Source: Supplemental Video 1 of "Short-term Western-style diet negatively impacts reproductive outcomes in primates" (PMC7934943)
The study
The authors followed the same female rhesus macaques through two ovarian stimulation and IVF cycles, one on a low-fat standard chow diet and one after 6–8 months on a high-fat Western-style diet. They compared follicular fluid, oocytes and embryo development between the two.

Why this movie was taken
Fertilized oocytes were filmed to record the timing and form of their divisions. This is the example from the standard chow diet group; Supplemental Video 2 is the Western-style diet example. One embryo, first filmed as a zygote, is shown in a 12-well culture dish under an Eeva dark-field time-lapse microscope (10× objective) inside an incubator. Greyscale, no fluorescent marker; a single view. Images were taken every 5 min, but no clock is printed and the paper does not say whether every image is kept in the movie. No scale bar. The printed text is a 2017 Auxogyn copyright and a code ending in A1 (probably the dish and well).

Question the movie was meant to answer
When and how does this embryo divide, into how many cells each time, and is there any fragmentation?

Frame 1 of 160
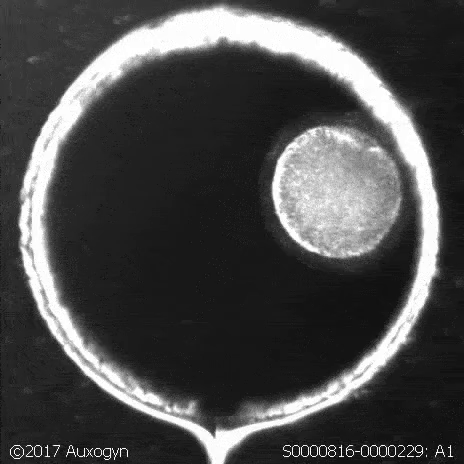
The subject is a fertilized rhesus egg, still a single cell and about to begin cleavage: rapid mitoses without growth, which partition a large cytoplasm into ever smaller blastomeres inside the zona pellucida. In primates these first divisions run mainly on mRNA, proteins and mitochondria that the oocyte stockpiled in the follicle, before the embryo's own genome is strongly active. That is why maternal diet could leave its mark here, in the timing of cleavage, in the number of daughters per division, or in cytoplasm shed as fragments. This chow-diet embryo serves as the reference.

At present the zygote is intact and undivided, with one continuous, nearly round outline, no cleavage furrow and no obvious fragments. Dark-field contrast comes from scattered light, so the cell's edge and its organelle-rich, granular cytoplasm shine, while the thin, more transparent zona shows only as a faint halo. Along one side, facing the nearby well wall, the bright margin is interrupted and slightly flattened, with faint hazy material outside it; a polar body beneath the zona might explain this, but none is resolved. Pronuclei cannot be made out either. Their envelopes may already have broken down for mitosis, or dark-field may simply not show them, so the cell-cycle stage remains open.

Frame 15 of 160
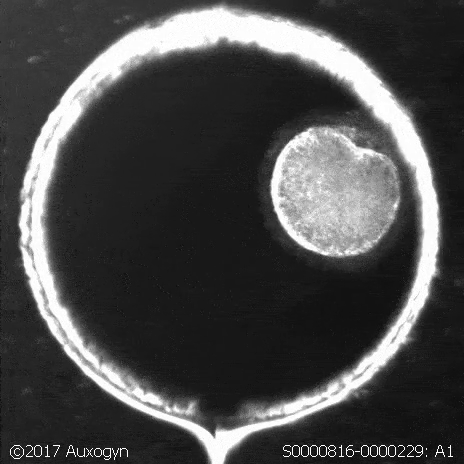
The zygote has probably begun its first cytokinesis, with a furrow cutting in from one side only. Its outline stayed steady for about the first ten frames, then the margin facing the well wall flattened around frames 11–13 and folded into a distinct notch by frames 14–15, while the opposite margin remained smooth and round. In animal cells generally, the anaphase spindle activates RhoA at the overlying cortex, where an actin-myosin band contracts; a spindle lying nearer this side could make the furrow start here first.

The notch forms at the previously interrupted margin, and faint granular material lies outside it beneath the zona. Haze was already there before the furrow, which favours a polar body over cytoplasm newly shed by the cleft, though it is unresolved. A transient cortical contraction remains possible until the furrow deepens.

If this is cytokinesis, the zygote had probably already entered mitosis when filming began: at 5 min per frame the furrow appears within about 70 min, whereas human zygotes take about 2.4 h on average from pronuclear fading to two cells (PMC4074839). There is still one cell, with no clear fragments.

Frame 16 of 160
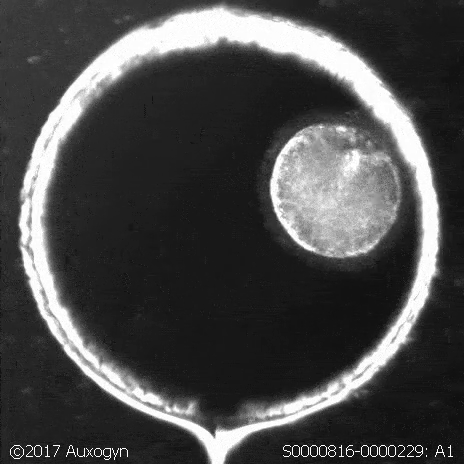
The furrow is now driving inward from its one side, which strengthens the case for cytokinesis over a passing cortical contraction. Within one frame (about 5 min if every image was kept), the shallow notch has become a strongly scattering cleft that reaches into the cytoplasm toward the cell's centre. The opposite margin is still smooth and unindented, so the daughters remain joined across most of the cell. The bright streak is probably the two infolded membranes, with new surface scattering light where the actomyosin band pulls the cortex in; organelles crowded at the furrow could add to it.

The cortex beside the cleft has also become uneven, with small granular lumps at its mouth where the edge was continuous before. Blebbing around an ingressing furrow could produce these, as could early fragmentation or the polar body being shifted. Whether they pinch off or are reabsorbed will decide this. The final number of daughters cannot be read yet.

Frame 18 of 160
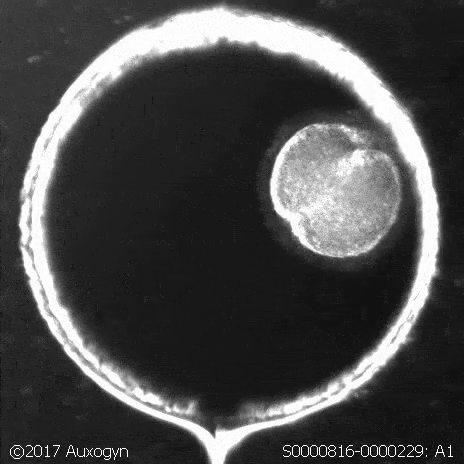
The zygote is now constricting from both sides along one plane, so this is almost certainly first cytokinesis rather than a passing cortical contraction. The cortex opposite the first cleft flattened in frame 17 and had folded inward by frame 18, about three frames (15 min if every image was kept) after the first notch. The contractile ring therefore probably closes asymmetrically, with the leading side activated earlier by a nearer spindle; a ring tilted to the view could exaggerate the delay.

A hazy granular band joins the two furrows, probably deep infolding membrane or organelles gathered at the midzone, but no continuous boundary is visible, so the daughters likely still share cytoplasm. The plane predicts two blastomeres of roughly similar size, with no third furrow established.

The lumps at the first cleft now blend into one daughter's granular edge, favouring blebbing or ruffling over shed fragments. A small fold beside the new furrow is probably similar, though a polar body near the first cleft remains possible.

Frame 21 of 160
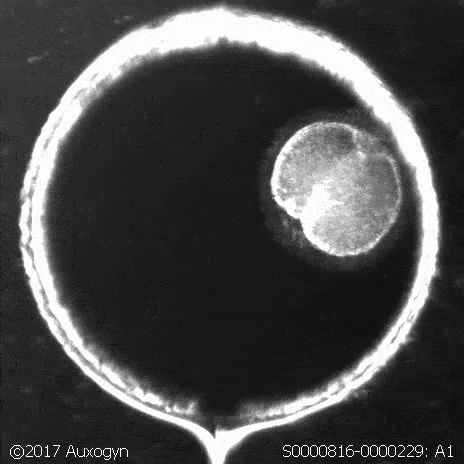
The later furrow is now catching up, so the zygote is being pinched into two lobes, although cytokinesis is not visibly complete. Over three frames (about 15 min if every image was kept), this side deepened from a shallow fold to a sharp cleft, with strongly scattering material spreading inward from it. That material is probably infolding membrane with organelles crowded behind it. At the first cleft the bright patch has faded by frame 21, perhaps because the apposed membranes now scatter less, though a tilt of the embryo could do the same. No continuous boundary crosses the middle, so a cytoplasmic bridge may persist, or overlapping daughters may hide the partition.

The fold beside the later furrow had smoothed out by frame 20, supporting reversible cortical ruffling. New lumps then appeared on the other daughter's margin, with faint strands outside it; neither is clearly a detached fragment. Hazy material still fills the first cleft, and could be a polar body, shed cytoplasm or an out-of-focus part of a daughter.

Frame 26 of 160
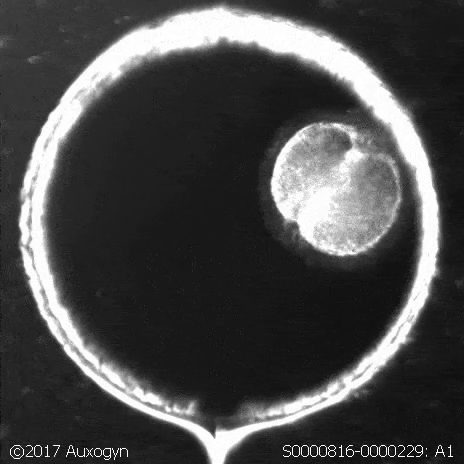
The zygote is probably finishing first cytokinesis and settling as two blastomeres of roughly similar size. About 55 min after the first notch (if every image was kept), both clefts hold their plane and no third furrow has opened. The strongly scattering band now runs almost from cleft to cleft, as expected if membrane is sealing the midplane with organelles crowded beside it. No sharp partition is visible, however, so a cytoplasmic bridge could remain.

Scattering at the first cleft returned in frames 25–26, so its earlier fading probably did not mark a lasting change in the membranes; tilt or local cortical movement explains it better. One daughter keeps a dark patch beside that cleft, perhaps organelle-poor cytoplasm or a vacuole.

The lumps beside the later furrow flattened back into their daughter's margin, supporting reversible blebbing over fragmentation. The strands outside have thinned to a small remnant at the cleft mouth, and the hazy material in the first cleft persists, still unidentified.

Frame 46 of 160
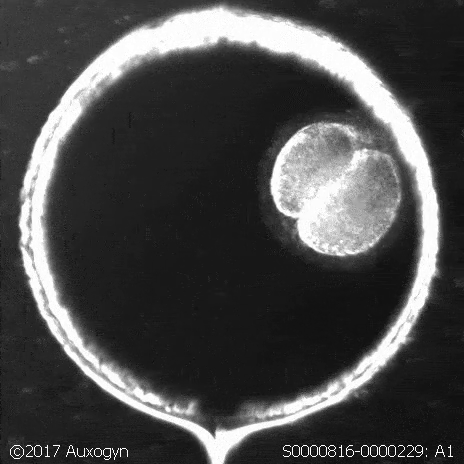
The embryo has settled into a two-cell stage, and first cytokinesis now looks complete at this resolution. Over 20 frames (about 100 min if every image was kept), the diffuse midplane band sharpened into a nearly straight border running from cleft to cleft, mostly by frames 36–39 with little change after. The two blastomeres have probably sealed their membranes and flattened together through cadherin-based adhesion, while the organelles crowded at the furrow spread back into the cytoplasm. A thin midbody bridge would be invisible here.

Their cortices have calmed too: the ragged margin at the later cleft rounded into a smooth lobe by frame 36, as expected when mitotic contractility relaxes. No third furrow or new fragment has appeared, so this is a division into two; the daughter nearer the well wall looks slightly larger, though tilt could cause that. Both are probably in interphase.

The other daughter's dark patch persists, fainter by frame 46. It could be a vacuole, organelle-poor cytoplasm or a re-formed nucleus. Hazy material remains at the first cleft.

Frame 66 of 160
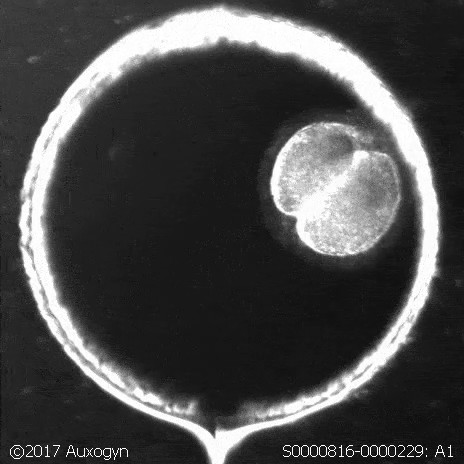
The embryo is holding at two cells, with both blastomeres probably in interphase, replicating DNA and preparing for second mitosis. About 255 min after the first notch (if every image was kept), neither daughter shows a new furrow or a clear fragment. In human embryos the two-cell stage averages about 10–12 h (PMC4074839, PMC5081708), so a quiet period now is expected.

A diffuse, weakly scattering zone has emerged in the daughter nearer the well wall, from about frame 53–56. The other daughter's dark patch remains distinct, so its fading at frame 46 was not lasting. With one such region in each cell, re-formed nuclei that exclude granular organelles become more plausible than a lone vacuole, although no nuclear envelope is resolved and organelle redistribution could look the same.

The border between the cells stays straight and the cleft margins are only slightly smoother, which fits stable adhesion and a relaxed cortex. The hazy material in the first cleft neither grows nor disappears, arguing against ongoing fragmentation there.

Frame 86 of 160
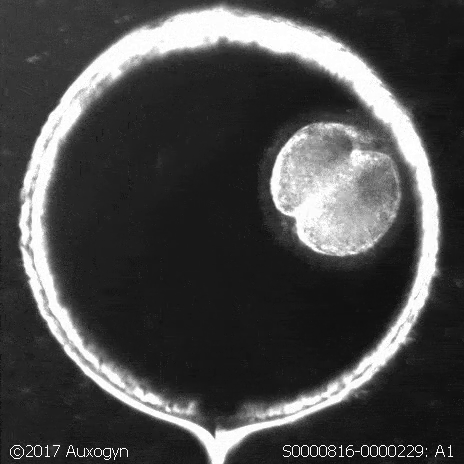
The embryo remains in its two-cell interphase, but its cytoplasm is reorganizing while its cortex stays quiet. About 355 min after the first notch (if every image was kept), neither blastomere has a new furrow or a clear fragment, and the later cleft keeps its shape.

The weakly scattering zone in the daughter nearer the well wall has grown, mainly from about frame 70 onward, and now reaches closer to the part of the contact beside the first cleft. Over the same period the strong scattering along the contact has begun to weaken, most at this first-cleft end, so the border looks less crisp there; beside the later cleft it is unchanged. Organelles, perhaps mitochondria and vesicles carried along microtubules, are probably leaving this end of the contact and the cytoplasm beside it, rather than gathering there. The membranes need not have changed, although a slight tilt or focus shift could also dim the border.

The zone spans more than a quarter of the embryo's width and has no sharp rim, so organelle-poor cytoplasm, perhaps with a nucleus inside, now fits better than a nucleus alone.

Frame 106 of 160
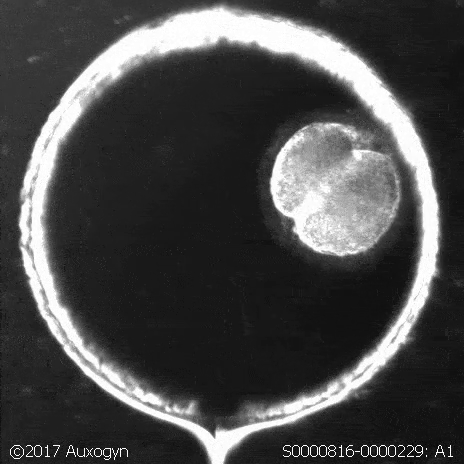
The embryo is still in its two-cell stage, about 455 min after the first notch (if every image was kept), with its organelles continuing to shift inside an otherwise quiet cortex. Neither blastomere has a new furrow or a clear fragment, and the duration remains compatible with the human two-cell interphase.

The scattering along the contact keeps fading, and the loss has now spread from the first-cleft end to the middle of the border. By frame 106 the strongest scattering is confined to a patch near the later cleft, itself smaller than at frame 86. The weakly scattering zone beside the well wall reached its greatest extent around frame 100 and has since become more diffuse, extending toward the contact. Microtubule-based transport and cytoplasmic flow could redistribute organelles this way, though small tilts could contribute. A zone this changeable is unlikely to be simply a nucleus; the other daughter's patch is steadier.

The well-wall daughter's margin is slightly rougher at the later cleft by frame 106. This might be renewed cortical activity before mitosis, but it is too small to call.

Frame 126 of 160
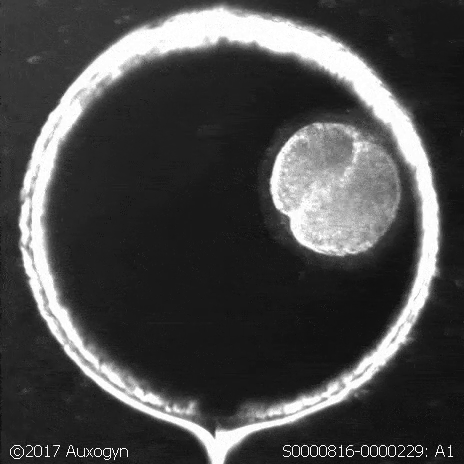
The embryo is still at two cells about 555 min after the first notch (if every image was kept), but its blastomeres are changing shape and mixing their contents, perhaps in late interphase or early mitosis. Strong scattering disappeared from the middle of the contact by about frame 110, and the patch near the later cleft shrank steadily to about half its frame 106 extent by frame 126. The well-wall daughter's weakly scattering zone also faded into more uniform cytoplasm. Microtubule rearrangement before mitosis could release clustered organelles this way, although cytoplasmic flow alone could too.

Between about frames 116 and 123 the well-wall daughter's shoulder bulged into the first cleft, hiding or displacing most of the hazy material there, and the later cleft grew shallower too. By frame 126 a curved, scattering border runs inward from the first cleft, beside the other daughter's now rounder dark patch. This is probably the existing contact bending or turning edge-on as cortical tension changes; a new furrow is possible but unproven.

The rough margin I noted at frame 106 smoothed within a few frames, so it was transient. No clear fragment has appeared.

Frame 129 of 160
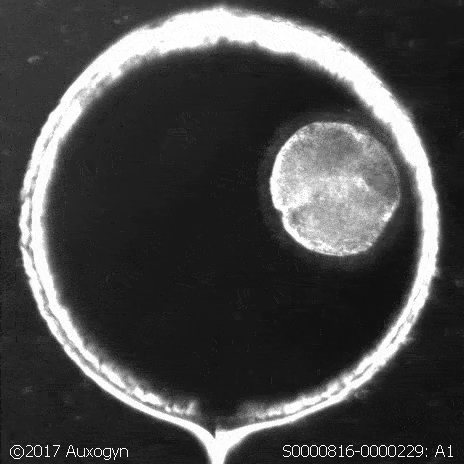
The well-wall daughter has probably entered its second cytokinesis, about 570 min after the first notch (if every image was kept), so the two-cell stage lasted roughly as long as in human embryos. Its smooth outer margin flattened in frame 128. By frame 129 it bends at a strongly scattering patch, well away from both old clefts, where an anaphase spindle may have triggered actomyosin contraction. A weakly scattering region with a bright inner edge has appeared beside this site, perhaps as a bulging lobe or organelle-poor cytoplasm. The furrow has not visibly crossed the cell, so I still count two.

The curved border at the first cleft dissolved by frame 128, and scattering now runs more directly across the embryo, favouring a shifting contact over a furrow there. Furrowing this soon makes late interphase at frame 126 unlikely for this daughter; it was probably already in mitosis. The other daughter shows no furrow, although its dark patch has become more diffuse, so the divisions may be asynchronous. No clear fragment has separated.

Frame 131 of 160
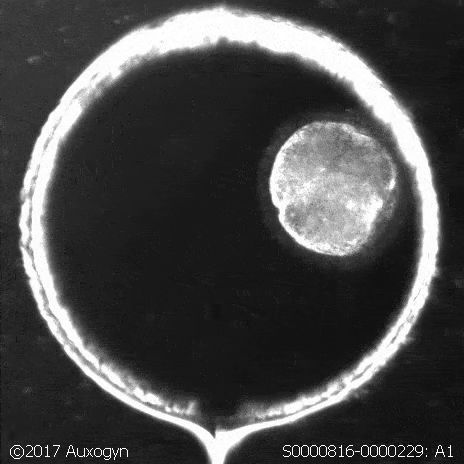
The well-wall daughter is now clearly in cytokinesis, about 580 min after the first notch (if every image was kept). Its bent margin has become an inward cleft about 7% of the embryo's diameter deep, and the strongly scattering patch has grown and moved inward, probably as the actomyosin ring pulls in membrane with organelles crowded behind it. A lobe now stands on either side.

The weakly scattering region beside the furrow sharpened in frame 130, and its strongly scattering inner edge runs from the furrow toward the first-division contact. At frame 131 that step is still present, although granular cytoplasm covers part of the region and its outer margin has drawn inward. This edge is therefore probably the cleavage plane, marking off one product beside the well wall, rather than the rim of a passing bleb. Overlap or rotation of the lobe could blur it, and nothing shows that the bridge has closed, so I still count one dividing blastomere.

Faint granular material lies outside the new cleft beneath the zona. It could be blebs, an early fragment or an out-of-focus lobe edge. The other daughter still shows no furrow, so asynchrony remains likely.

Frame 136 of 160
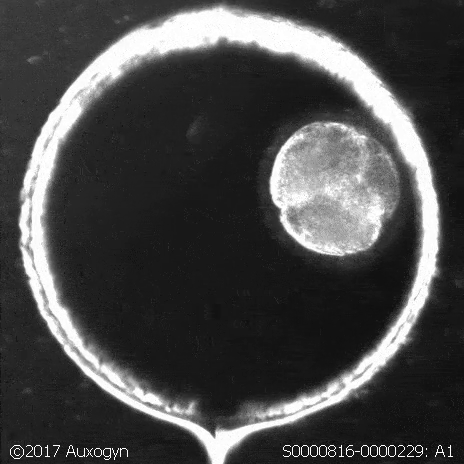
The embryo is probably passing through a three-cell stage, as the well-wall daughter finishes pinching into two while its sister stays undivided. One product is a weakly scattering lobe against the well wall; the other borders the later first-division cleft. The edge between them runs from the new cleft obliquely inward to the first-division contact and persists through frame 136, about 605 min after the first notch (if every image was kept), although a cytoplasmic bridge could remain. A border running inward from the old first cleft, clear from frame 132, separates the well-wall lobe from the undivided sister and is probably the first-division contact turned edge-on. It lies nearer the well wall than during interphase, so the sister probably rounded out into her dividing neighbour.

Along the rest of that contact a scattering band curves to the later cleft, and beneath it the second product has gained an organelle-poor zone beside this cleft. The lobe scatters weakly, perhaps because it lies partly out of focus; its persistence favours a blastomere, though a large fragment is not excluded.

The ragged cortex at the new cleft largely smoothed by frame 136, favouring reversible blebbing; no fragment has clearly separated.

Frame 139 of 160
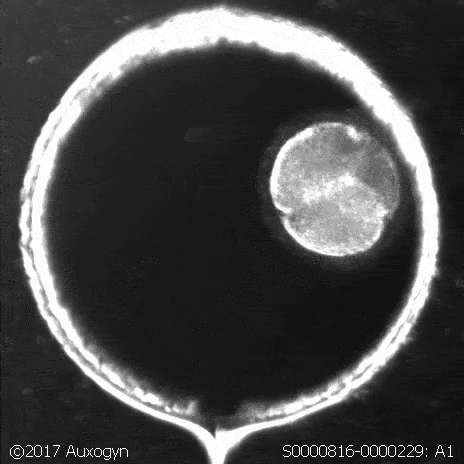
The embryo probably still has three blastomeres, now settling against one another. The edge between the well-wall daughter's two products stays sharp at frame 139, about 620 min after the first notch (if every image was kept): the weakly scattering lobe meets its more granular sibling along an oblique line ending at the new cleft, which keeps a compact, strongly scattering patch. This favours a persisting partition over furrow regression, although a cytoplasmic bridge would be invisible.

The product bordering the later first-division cleft now rises to a peak at a bright central point. From there one border runs to the later cleft, where this product meets the undivided sister, and another to the newest cleft, where it meets the well-wall lobe. Adhesion and cortical tension probably pull the three cells into a shared junction there. The stretch of first-division contact nearer the old first cleft has become hard to follow, perhaps by tilting as the sister changes shape.

The sister's dark patch, diffuse around frame 136, is more compact again by frame 139 beside a bright spot at the old first cleft. Her outer margin is still smooth and unfurrowed. No clear fragment has separated.

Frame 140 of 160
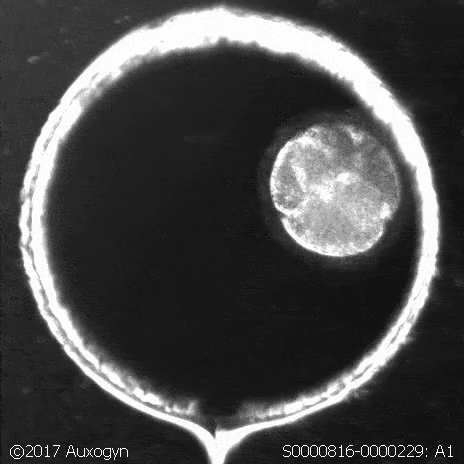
The sister has probably begun her own second division, about 55 min after furrowing was first seen in the well-wall daughter (if every image was kept). In one frame her outer margin, smooth through the whole two-cell stage, flattened and turned granular on the side away from the well wall. A weakly scattering, lens-shaped region also appeared inside her beside the later first-division cleft, with a strongly scattering inner edge.

A flattened margin and a similar crescent came before the well-wall daughter's furrow too, so an actomyosin ring may be folding membrane inward here, with organelles crowded at the plane. This would be an ordinary, slightly delayed division rather than an abnormal early recleavage, because this cell had not divided since the first cleavage. Alternatively, the lens could be an organelle-poor bleb or an emerging fragment, since no notch has formed yet.

Three blastomeres remains my count. The well-wall daughter's two products keep their outlines, with the newest cleft and its scattering patch in place, and nothing has clearly separated.

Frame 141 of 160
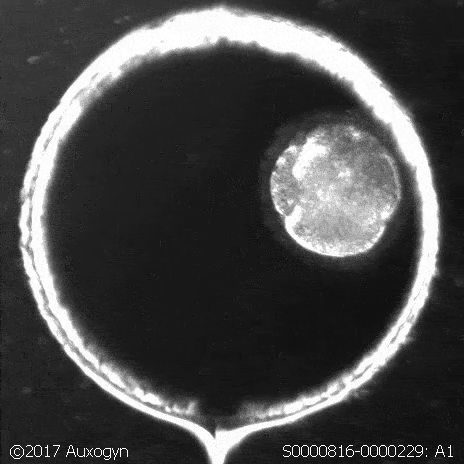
The sister is now probably in cytokinesis, so the frame 140 flattening was more than passing cortical unrest. In one frame (about 630 min after the first notch, if every image was kept), her flattened outer margin became a sharp notch about 5% of the embryo's diameter deep. A thick, strongly scattering band runs inward from it, probably infolding membrane with organelles packed behind an actomyosin ring. The lens-shaped region has become a lobe lying between this notch and the later first-division cleft, and its smooth margin has turned beaded, as a blebbing cortex would.

This looks like a fourth blastomere forming. Notch and lobe both lie on what was the sister's outer margin, on her side of the later first-division cleft, so she is much the likeliest parent, dividing about an hour after her neighbour. The well-wall daughter's products show no new indentation, which argues against rapid recleavage.

The cell boundaries near the centre have blurred, perhaps as the dividing sister shifts against her neighbours. The band does not yet reach the later cleft, so the partition is incomplete and a large emerging fragment remains possible.

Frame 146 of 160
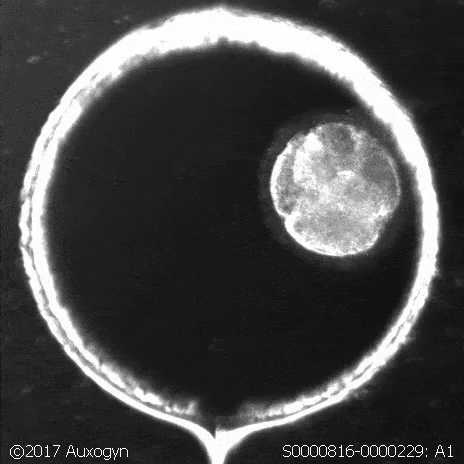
The embryo now probably has four large compartments, as the lobe beside the later first-division cleft settles into a blastomere-like shape about 655 min after the first notch (if every image was kept). Its beaded margin smoothed from about frame 144 into a continuous curve, as expected when blebs retract and cortical tension evens out. The strongly scattering band at its inner edge persists and is brightest at the mouth of the notch, probably organelles still crowded behind the furrow. A cytoplasmic bridge could remain.

The lobe and the remaining part of the sister, which reaches to the old first cleft, are therefore probably her two daughters. The well-wall daughter's two products keep smooth margins without new furrows. A very large fragment is not excluded.

A weakly scattering patch is distinct again by frame 146 in the sister product next to the old first cleft, where her dark patch lay before division. It could be inherited organelle-poor cytoplasm or a re-forming nucleus. The central bright point became a short arc capping the well-wall product beneath it, probably membranes meeting as the cells adjust their contacts. No small fragment has clearly separated.

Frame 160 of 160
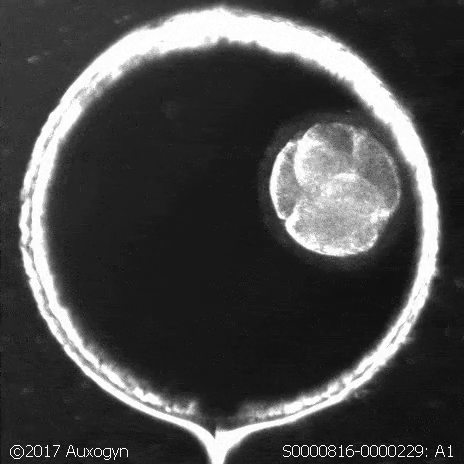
The embryo ends at a probable four-cell stage, its blastomeres settling into stable contacts about 725 min after the first notch (if every image was kept). The borders around the lobe beside the later first-division cleft, and between the sister's other product and the well-wall lobe, sharpened mostly by frame 153, as expected when membranes seal and organelles disperse from the furrows. The central arc broadened into a dome over the well-wall product that borders the later cleft, probably cells pressing together as cortices relax.

The sister's lobe has lasted about 95 min without being shed or reabsorbed, and it shows about a tenth of the embryo's projected area, with more perhaps hidden behind its neighbour. Both favour a blastomere over a fragment. Each first-division daughter has thus probably split once, along differently oriented planes. A two-cell stage of about 9.5 h and roughly one hour at three cells fall inside the ranges the Eeva test rates as favourable in human embryos, 9.33–11.47 h and 0–1.73 h (PMC6688364).

The sister product beside the old first cleft keeps its weakly scattering patch, possibly a nucleus or organelle-poor cytoplasm. No new furrow or clear fragmentation appeared, so the likely sequence is one, two, three, four.

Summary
The zygote partitions a fixed cytoplasm by mitosis and actomyosin cytokinesis, probably relying mainly on oocyte supplies. Times assume every 5-min image was kept. It notched on one side by frames 14–15 (about 70 min into the movie) and on the other by frame 18, and two blastomeres had sealed together by about frames 36–39. They stayed at two cells for hours, their cortices quiet while their organelles shifted. At frames 128–129, about 9.5 h after the first notch, the well-wall daughter began dividing, giving three cells. At frames 140–141, 55–60 min later, her sister furrowed on her own outer margin, beside the later first-division cleft, and four blastomeres settled by frame 160. Each first-division daughter therefore probably divided once; nothing suggests rapid recleavage.

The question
The movie answers the question for timing and cell number fairly clearly, but only partly for fragmentation. The embryo went from one cell to two (frames 15–39), three (129–139) and probably four (140–160), most likely with two daughters per division. Both intervals fall within the ranges the Eeva test rates as favourable in human embryos (9.33–11.47 h and 0–1.73 h, PMC6688364), though rhesus norms may differ. No clear, lasting fragment appeared; the lumps at furrows (frames 16–26, 131–136, 141–144) were reabsorbed or smoothed. The haze beside the first cleft was present before cleavage, which favours a polar body, but it is unresolved and was largely hidden once the cleft filled around frame 123. In the Western-style diet example, by contrast, the first division leaves an irregular embryo with apparent pieces outside it, so fragmentation of that extent would probably be visible here. One focal view can still hide small fragments, and one embryo per group cannot show a diet effect.

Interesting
1. The first furrow began on one side, about 15 min before the other, near possible polar-body material. The spindle may lie off-centre, perhaps toward the animal pole. The delay is fairly certain; its cause is a guess. The Western-style diet embryo also starts with a one-sided notch, so this need not be abnormal. Imaging tubulin, active RhoA and the polar body in 3D across many zygotes would test it.

2. Organelles redistributed during the two-cell stage (frames 53–126): a weakly scattering zone formed and faded in the well-wall daughter, while strong scattering along the contact was lost progressively, first at the first-cleft end, then mid-contact (by about frame 110) and last beside the later cleft. This may reflect microtubule transport of mitochondria or cytoplasmic flow. I am moderately sure of the change, less sure that tilt contributes nothing. Mitochondrial and nuclear dyes with brief nocodazole treatment would help.

3. The well-wall daughter, perhaps slightly larger, divided about an hour before its sister. During that division the contact near the first cleft was displaced toward the well wall and then returned by about frame 142, perhaps because the sister rounded up before her own mitosis. Unequal inheritance of cytoplasm or cell-cycle regulators could set the order. I am fairly confident of the asynchrony and parentage, but not of the size link. Labelled histones and membranes, 3D volumes and lineage tracing across embryos could test the cause.

